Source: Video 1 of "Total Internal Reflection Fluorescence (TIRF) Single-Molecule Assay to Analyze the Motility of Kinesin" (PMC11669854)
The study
A methods paper on preparing labelled microtubules, imaging single fluorescent kinesin molecules on them by TIRF microscopy, and measuring motor parameters from the recordings. There are no cells; everything is purified proteins in a glass chamber.

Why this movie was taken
It is an example recording of the assay, with KIF1A(1-393)LZ, a truncated kinesin-3 motor made into a dimer with a leucine zipper and tagged at its C-terminus with mScarlet I. Microtubules polymerised from porcine tubulin, part of it biotin- and dye-labelled, are stabilised with Taxol and fixed to a streptavidin-coated coverslip; the motor is added with ATP at room temperature. One merged panel: filaments (cyan) are microtubules, spots in magenta are the motor channel (colours inferred from the frames, not stated). The microtubule image was taken only once, in the first frame, so it cannot show later changes. The motor was imaged at 10 frames per second; the video is played at 5× speed. Scale bar 10 µm.

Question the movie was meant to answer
How do single KIF1A(1-393)LZ molecules behave on and around the microtubules over time?

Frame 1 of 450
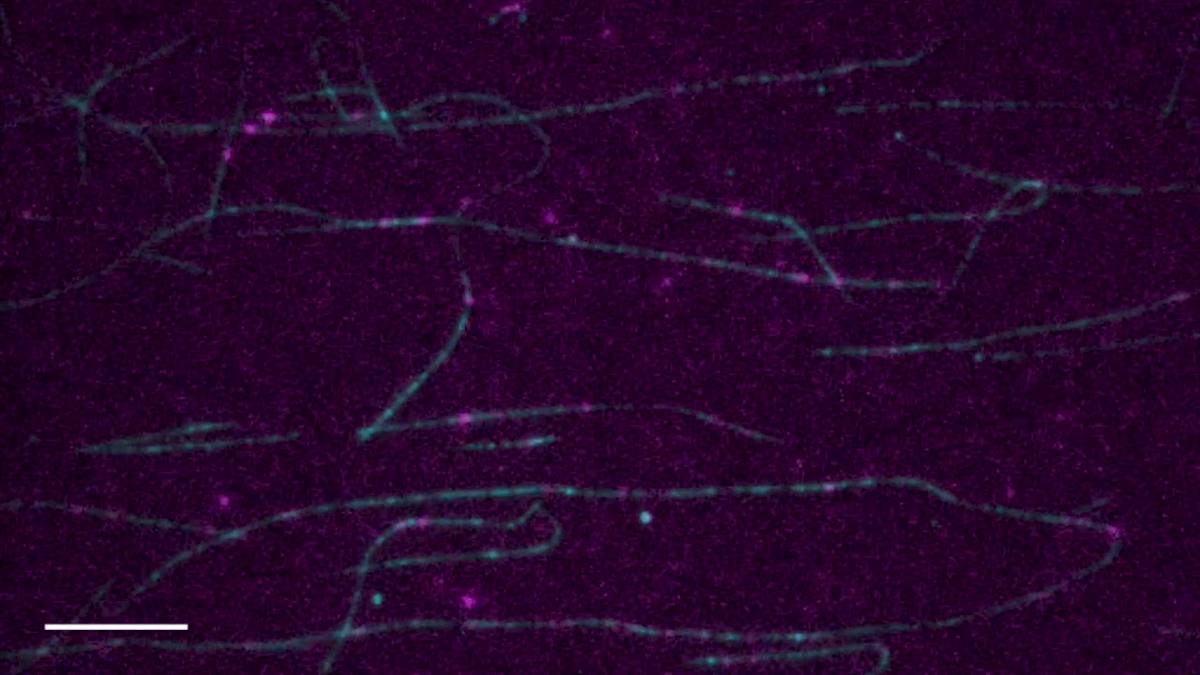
KIF1A(1-393)LZ is a stripped-down kinesin-3: it keeps the motor domain and neck but lacks the cargo-binding and regulatory tail, and a leucine zipper holds two heads together. From other work, such dimers hydrolyse ATP to walk in 8 nm steps toward the microtubule plus end, at roughly 1 µm/s or more. A lysine-rich loop in each head grips tubulin's acidic tails, helping the motor stay attached over long runs. The assay asks how often motors land, how fast and far they travel, and where they pause or let go.

The tracks are Taxol-stabilised microtubules held to the glass by biotin–streptavidin. Many are tens of micrometres long and lie roughly parallel, probably aligned by flow during loading, while others bend, cross or overlap. Their patchy brightness probably reflects uneven incorporation of labelled tubulin. Nothing marks their polarity, so only motor travel can reveal the plus ends.

Motors are already bound: discrete mScarlet spots sit sparsely along many filaments, at crossings and near some ends. A few lie away from any visible filament, probably stuck to glass, while motors diffusing in solution may add to the haze. Brighter spots could be several motors together. One frame cannot distinguish walking from paused motors.

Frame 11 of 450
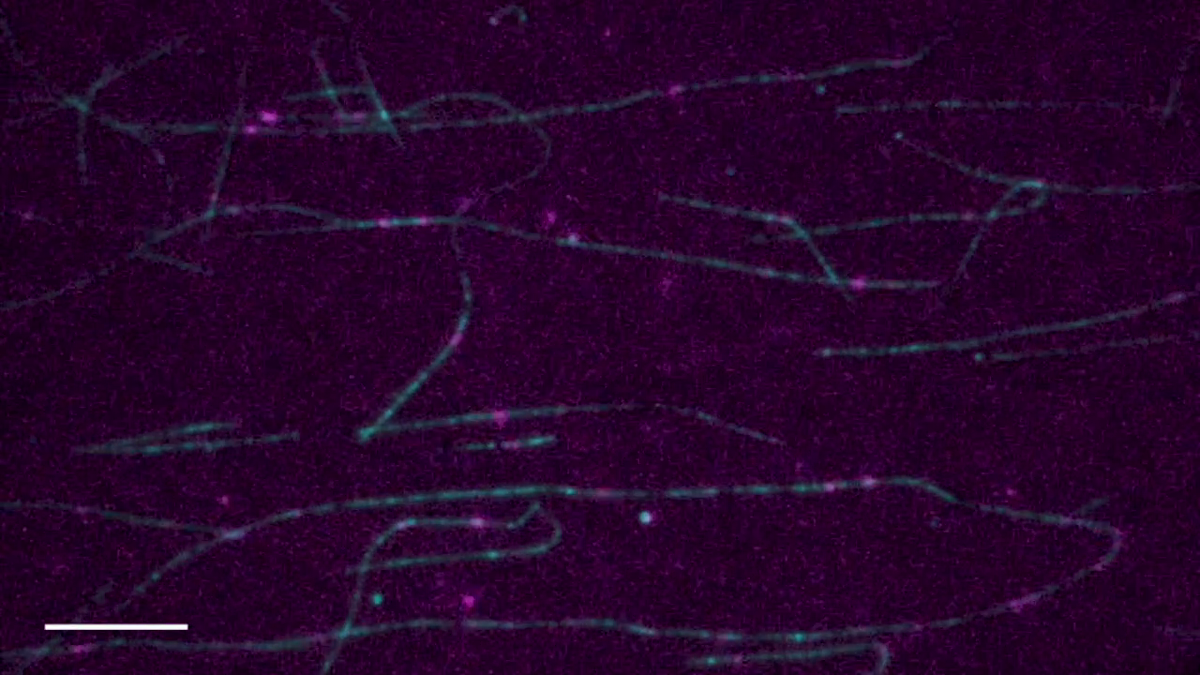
KIF1A(1-393)LZ dimers are walking, and their direction now reveals microtubule polarity. One motor on the middle filament barely moves at first, then runs about 2.5 µm toward the thin, tapering end, marking that as the plus end. Another advances about 3 µm toward the hook of the small bent filament, and a third follows the curved filament down toward its sharp junction with the middle one. Such smooth, one-way travel fits ATP-driven stepping rather than diffusion along the lattice. If each movie frame is one 0.1 s exposure, these runs average roughly 2.5–4 µm/s, fast for this motor, so playback may skip exposures.

Near the middle filament's plus end, another motor brightens, then fades almost completely, by detachment or bleaching.

The off-track spots beside the long filaments stay put, supporting adhesion to glass. The bright spot near the upper crossings also barely moves, perhaps a stalled motor or small aggregate.

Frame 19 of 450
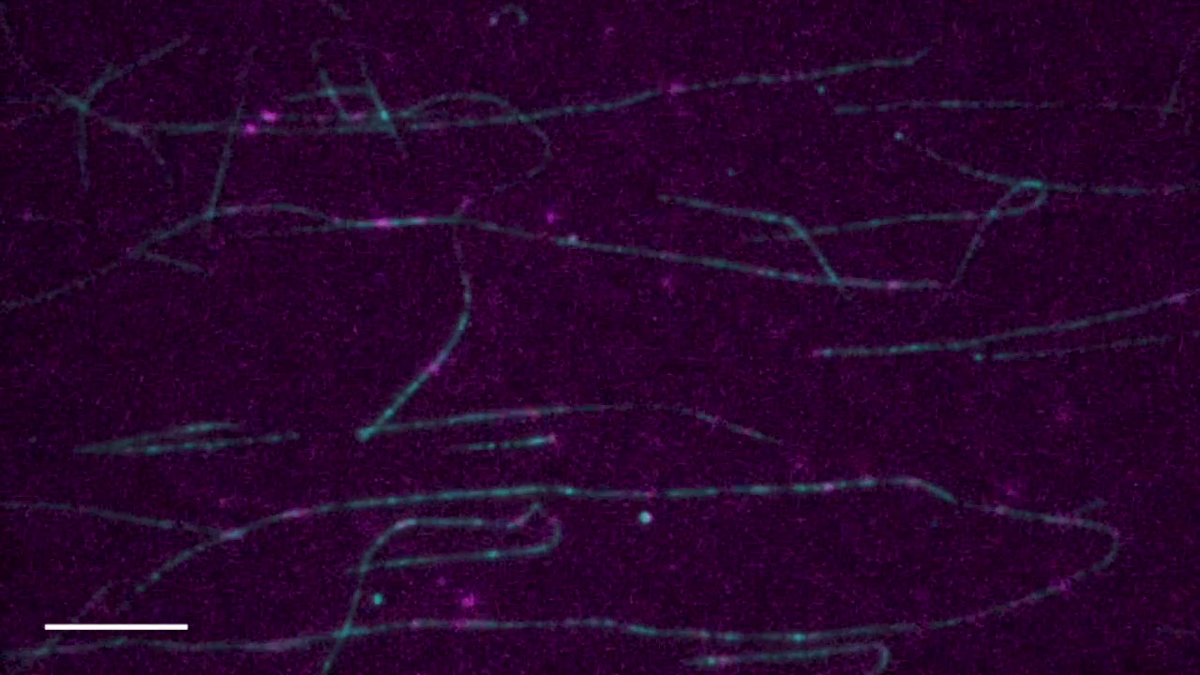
Several KIF1A dimers keep walking processively, each holding its direction and staying on its own track. The motor on the curved filament covers about 2.5 µm more toward the sharp junction, and the one on the small bent filament advances nearly 3 µm toward its hook, dimming as it goes. Another walks about 3 µm away from the sharpest part of the large bend, along that filament's lower arm. On the short isolated filament a motor moves about 3 µm to the brighter end by frame 19, the first sign that this is its plus end. These similar distances suggest a shared, ATP-limited stepping rate, with the curves causing no obvious stall.

The middle filament's bright motor dims sharply early on, and only a weak signal is seen farther toward the tapered end. One mScarlet may have bleached, or one of two overlapping motors may have let go, leaving the other walking.

The bright pair near the upper crossings barely moves, so some bound motors are stalled, inactive or aggregated. The persistent off-track spots flicker in place, still consistent with glass adhesion.

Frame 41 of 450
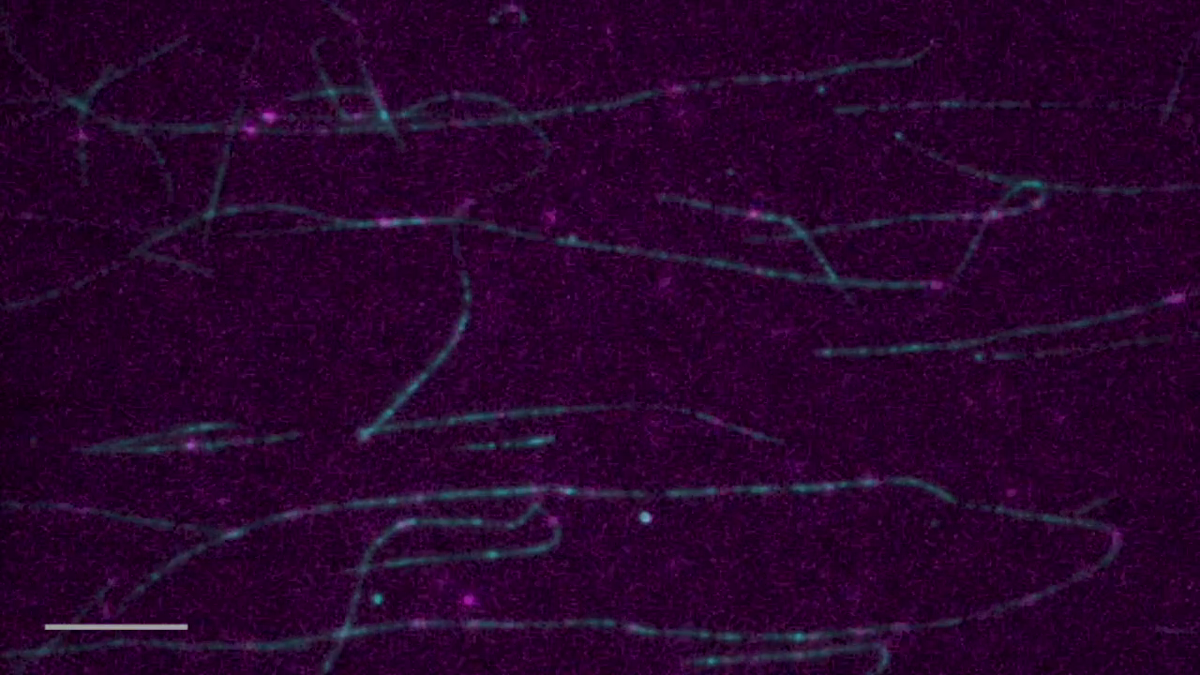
Some KIF1A dimers are now running out of track. On the long filament below the kinked one, a motor walks about 3 µm to the tip by frame 26 and is still there at frame 41. This marks the plus end and shows that this motor does not let go at once when it has nowhere to step; its grip on tubulin tails probably helps hold it. Signal also lingers around the hook of the small bent filament. On the curved filament the earlier walker dims after about frame 32 but keeps moving and reaches the sharp junction near frame 41, where other signal had already sat at 25–33. The plus end of the curved filament therefore lies at the junction, and the dimming fits loss of one of two mScarlets rather than of the motor.

On the looped filament a motor follows the entire loop: it is at the top at frame 26, on the outer curve by 30, on the lower side by 38 and back at the crossing by 41. Smooth, tight bending of the lattice does not stop it.

Fresh motors replace those lost, as spots appear on the kinked filament, the short bundle and the upper-left cluster. The one on the kinked filament advances about 1.5 µm, slower than earlier runs. The bright upper pair stays fixed.

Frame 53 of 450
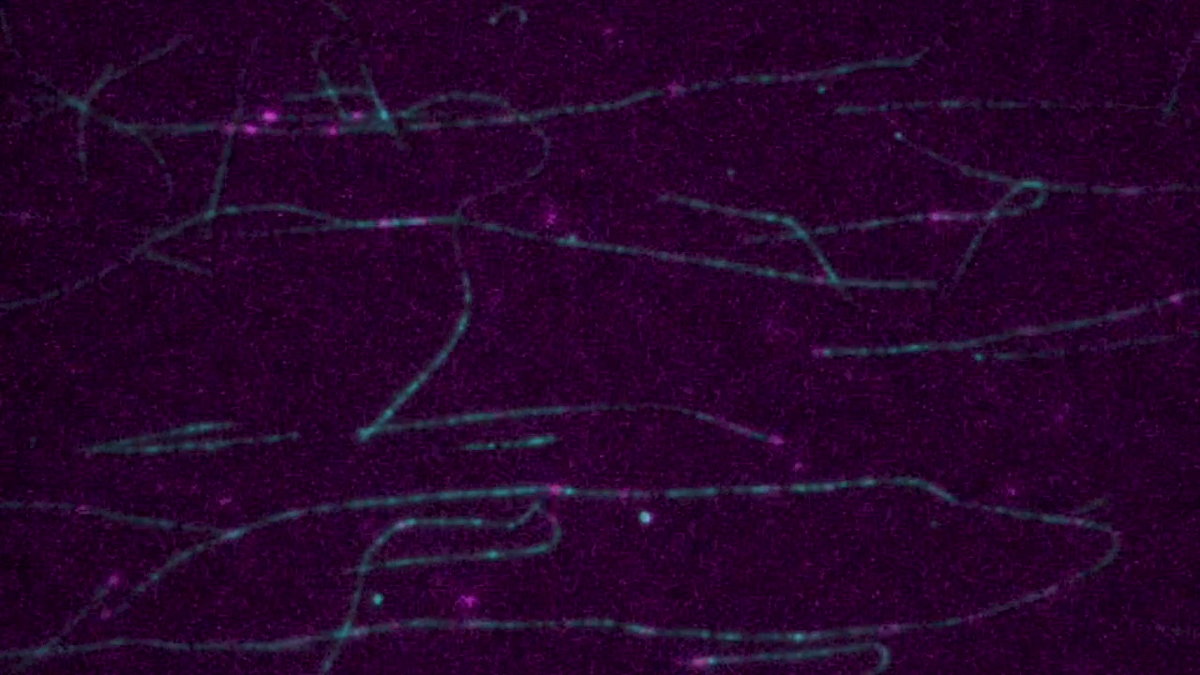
KIF1A dimers keep running, and end-holding proves temporary. The motor parked at the tip of the long filament below the kinked one fades by frame 43 and is gone by about frame 47. It either let go or bleached; with no ATP-driven step available, the tubulin grip may only delay release.

On the middle filament's tapered arm, a bright motor appears about 3 µm from the tip near frame 46 and walks to it by frame 53, confirming this as the plus end. A second, slower motor creeps along behind it. On the looped filament, the motor that rounded the loop keeps going and moves about 4 µm farther from the crossing, pointing that track's plus end toward the kinked filament. A motor near the far part of the filament with the blunt end walks nearly 5 µm toward that end, which suggests that the blunt end is plus.

Motors on the kinked filament and the short bundle disappear, while new ones appear on the upper filaments and reach the end of the bottom hairpin, so binding and loss continue together. A stationary spot also brightens at the blunt end. The bright upper pair stays fixed.

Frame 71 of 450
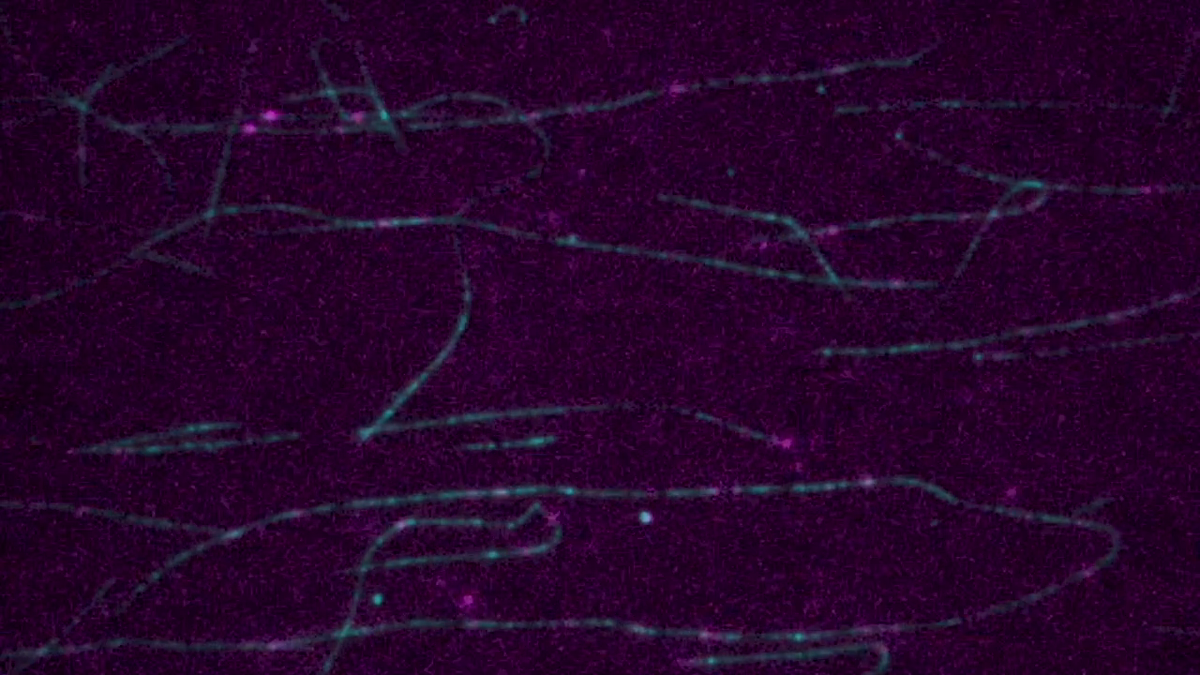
KIF1A dimers are now converging on a plus end. At the middle filament's tapered tip one motor is already parked when another appears on the arm behind it at frame 56. The follower dims but keeps moving and reaches the tip by about frame 70, so the two probably sit there together. The tip stays occupied through frame 71, but with two motors involved this need not be one long hold. The hairpin end dims after frame 62 without emptying for long, and the blunt-end spot is gone by frame 56.

Two long runs continue. On the looped filament, the motor that came round the loop covers another 8 µm and nears the kinked filament by frame 71. On the blunt-ended filament a motor walks about 6 µm toward the blunt end, supporting that polarity. A motor rounds the sharpest part of the large bend around frames 58–66 without slowing. By contrast, one on the long top filament stops at about frame 58 and is still held at 71, showing that a moving dimer can pause.

The off-track spot near the middle of the field goes dark at about frame 53 and stays dark to 71, through bleaching, a long dark state or release from the glass. The upper pair remains immobile.

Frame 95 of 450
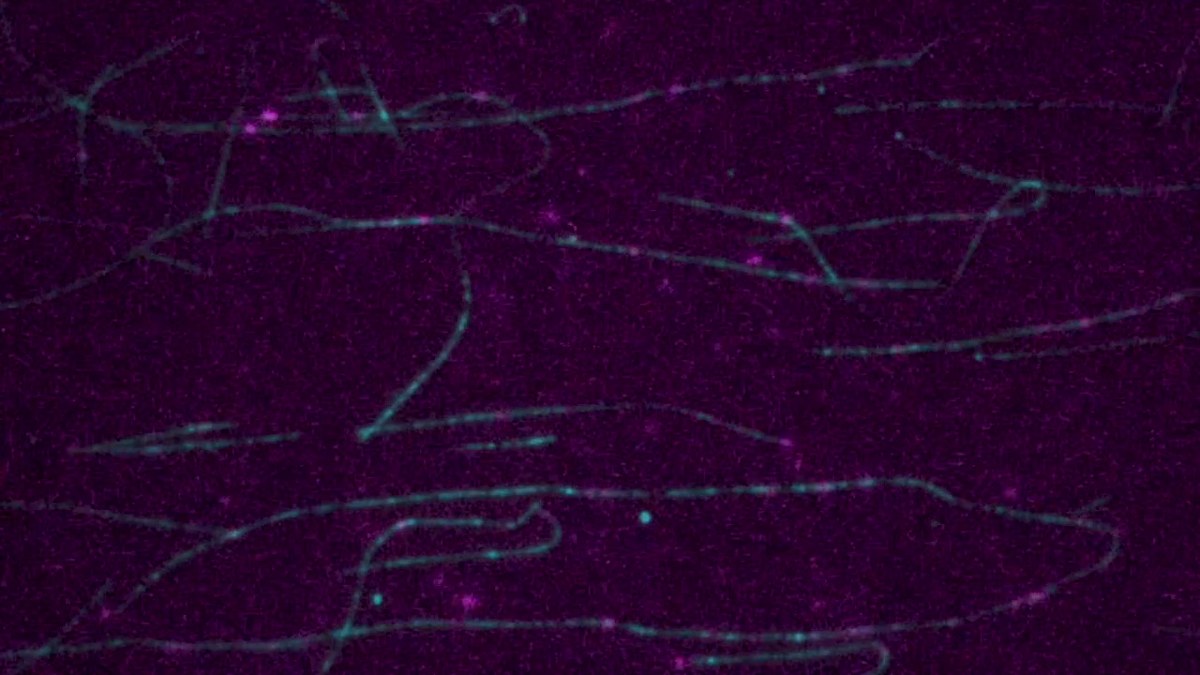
KIF1A dimers are turning over at plus ends and finishing long runs. The middle filament's tip stays occupied through frame 83, is nearly dark at 87 and bright again by 91; a new arrival or blinking of a held mScarlet could explain this.

On the looped filament, the motor that came round the loop passes the kinked filament by frame 77 and advances about 4.5 µm by frame 83, approaching a spot already near that filament's end. It has now travelled about 24 µm since frame 20, which strengthens the polarity inferred there. Signal then persists slightly beyond the imaged filament, where a dim or loosely held end may have shifted since the single microtubule image. On the blunt-ended filament the long-run motor covers another 9 µm toward the blunt end.

On the long top filament, the paused motor starts walking again at about frame 76, so its stop was reversible and not inactivation. A motor briefly reaches the plus end of the long filament below the kinked one at frame 87, and another follows upstream by 95. On the small bent filament a motor comes along the lower arm to the hook by 79, and the hairpin end brightens again as a walker arrives near 93. The off-track spot that had gone dark returns at about 76, which fits blinking or rebinding rather than permanent bleaching. The upper pair remains immobile.

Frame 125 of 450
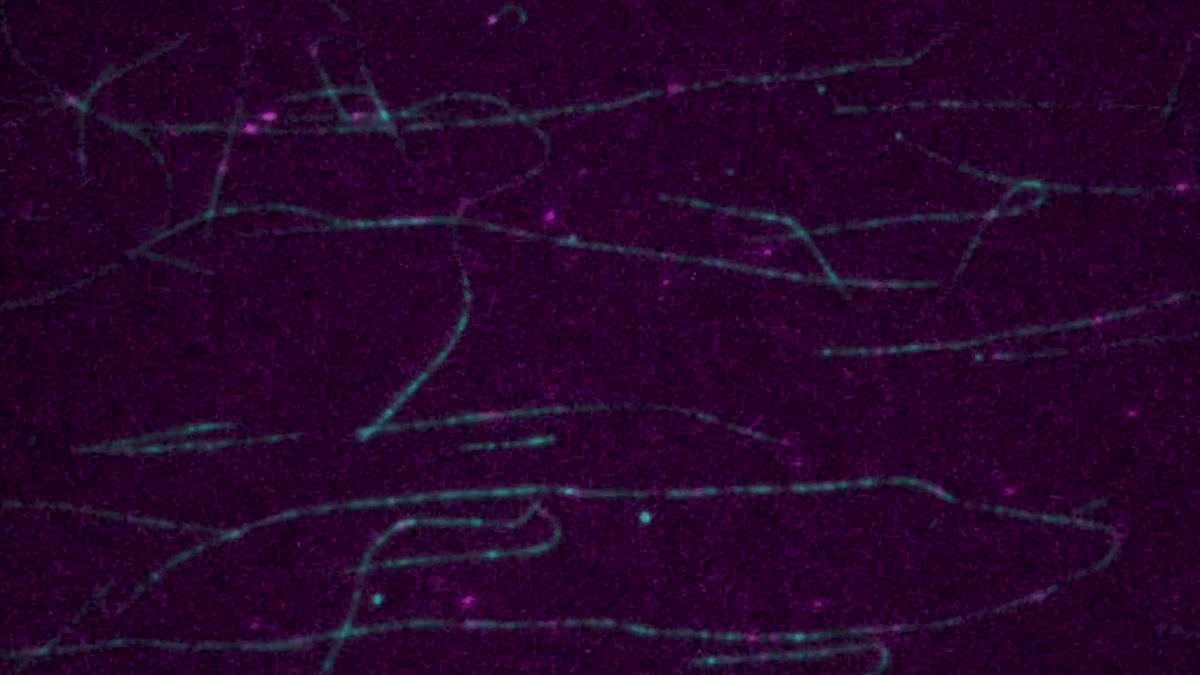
A KIF1A dimer completes one of the longest runs, and plus ends keep turning over. On the blunt-ended filament the motor tracked since frame 40 reaches the blunt end at about 110, some 26 µm in 70 frames, and disappears within a frame or two. This establishes the plus end there and shows that arrival can also be followed by immediate loss. Other motors follow on the same track.

At the middle filament's tip the signal halves abruptly at about frame 104 and then holds a weak level, as expected if one of two held motors, or one of two mScarlets, was lost. The hairpin end empties after 105. Signal builds at one end of the small hooked filament at the top and persists through 125.

On the long top filament a walker reaches the fixed spot at about frame 102. The combined signal brightens by about half, then a spot emerges on the far side by 110–113 before being lost. The fixed motor is left as it was, so a stalled dimer did not clearly block a moving one, which may have used another protofilament.

Beyond the imaged end of the looped filament, bright signal shifts back and forth by several micrometres and at times overlaps the long filament below. Motors held at a free, swinging plus end would explain this better than motors stuck to glass. The upper pair stays fixed.

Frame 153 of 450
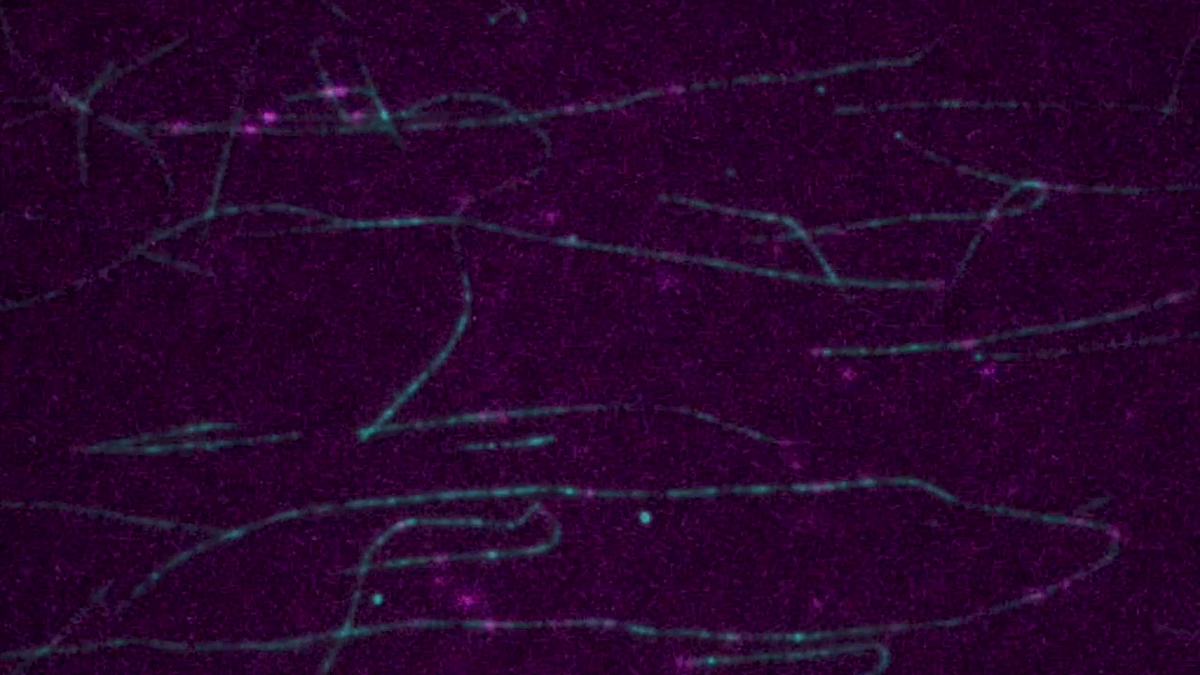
KIF1A dimers are reoccupying several ends while others empty. The hooked filament's end-held signal is gone by frame 130, so that stay was short. By frame 153 motors sit at the blunt end, the hairpin end and the plus end of the long filament below the kinked one, and another motor follows toward the blunt end on the same track. The middle filament's tip keeps its weak signal throughout.

On the short bundle, a motor appears near the crossing at about frame 140 and moves nearly 4 µm away by 153. It brightens on the way and looks double at 153, so a second dimer may be walking with it.

The fixed site on the long top filament stays occupied throughout, as it has since the first frame, which favours a stalled motor over repeated visits. The off-track spot above the long filament flickers and dims slightly between about 130 and 148 but does not vanish, so a weak frame need not mean that a molecule has left. The upper pair stays fixed.

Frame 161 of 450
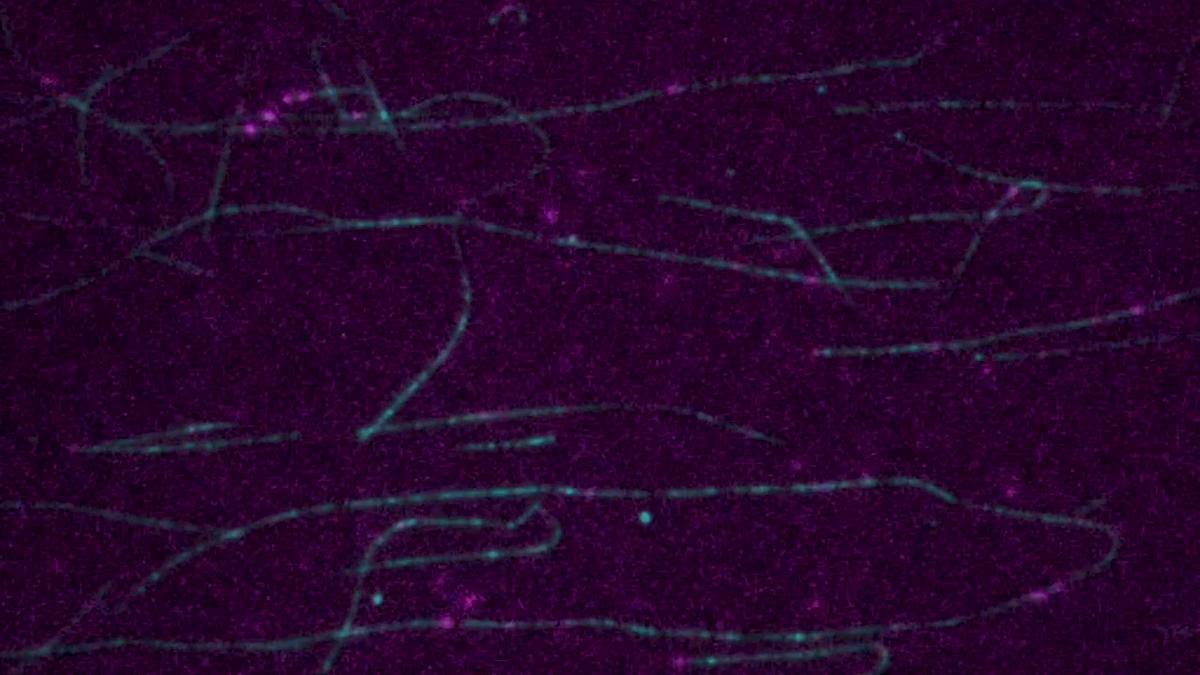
KIF1A dimers on separate tracks advance by nearly the same distance, as expected if each steps at a rate set by the same ATPase cycle. The motor on the short bundle keeps walking about 2.6 µm away from the crossing, toward the free end of its own short filament. Another covers about 2.2 µm toward the blunt end of its filament, and a third moves about 3 µm along the lowest long filament, away from its large bend. On the curved filament a dim motor advances about 3.5 µm toward the sharp junction and is still walking at 161, so faintness should not be read as slowness. These directions agree with the plus ends found earlier.

The bundle motor is also nearing the bright upper pair, but the pair sits on the two neighbouring, nearly parallel filaments, not on the walker's own track.

On the looped filament, signal shifts from the outer leg into the loop, matching the earlier polarity.

The plus end of the long filament below the kinked one empties, while signal farther back could be the next arrival. The middle filament's tip loses its weak signal near 156. The hairpin end stays occupied, and the motor on the long top filament remains stalled.

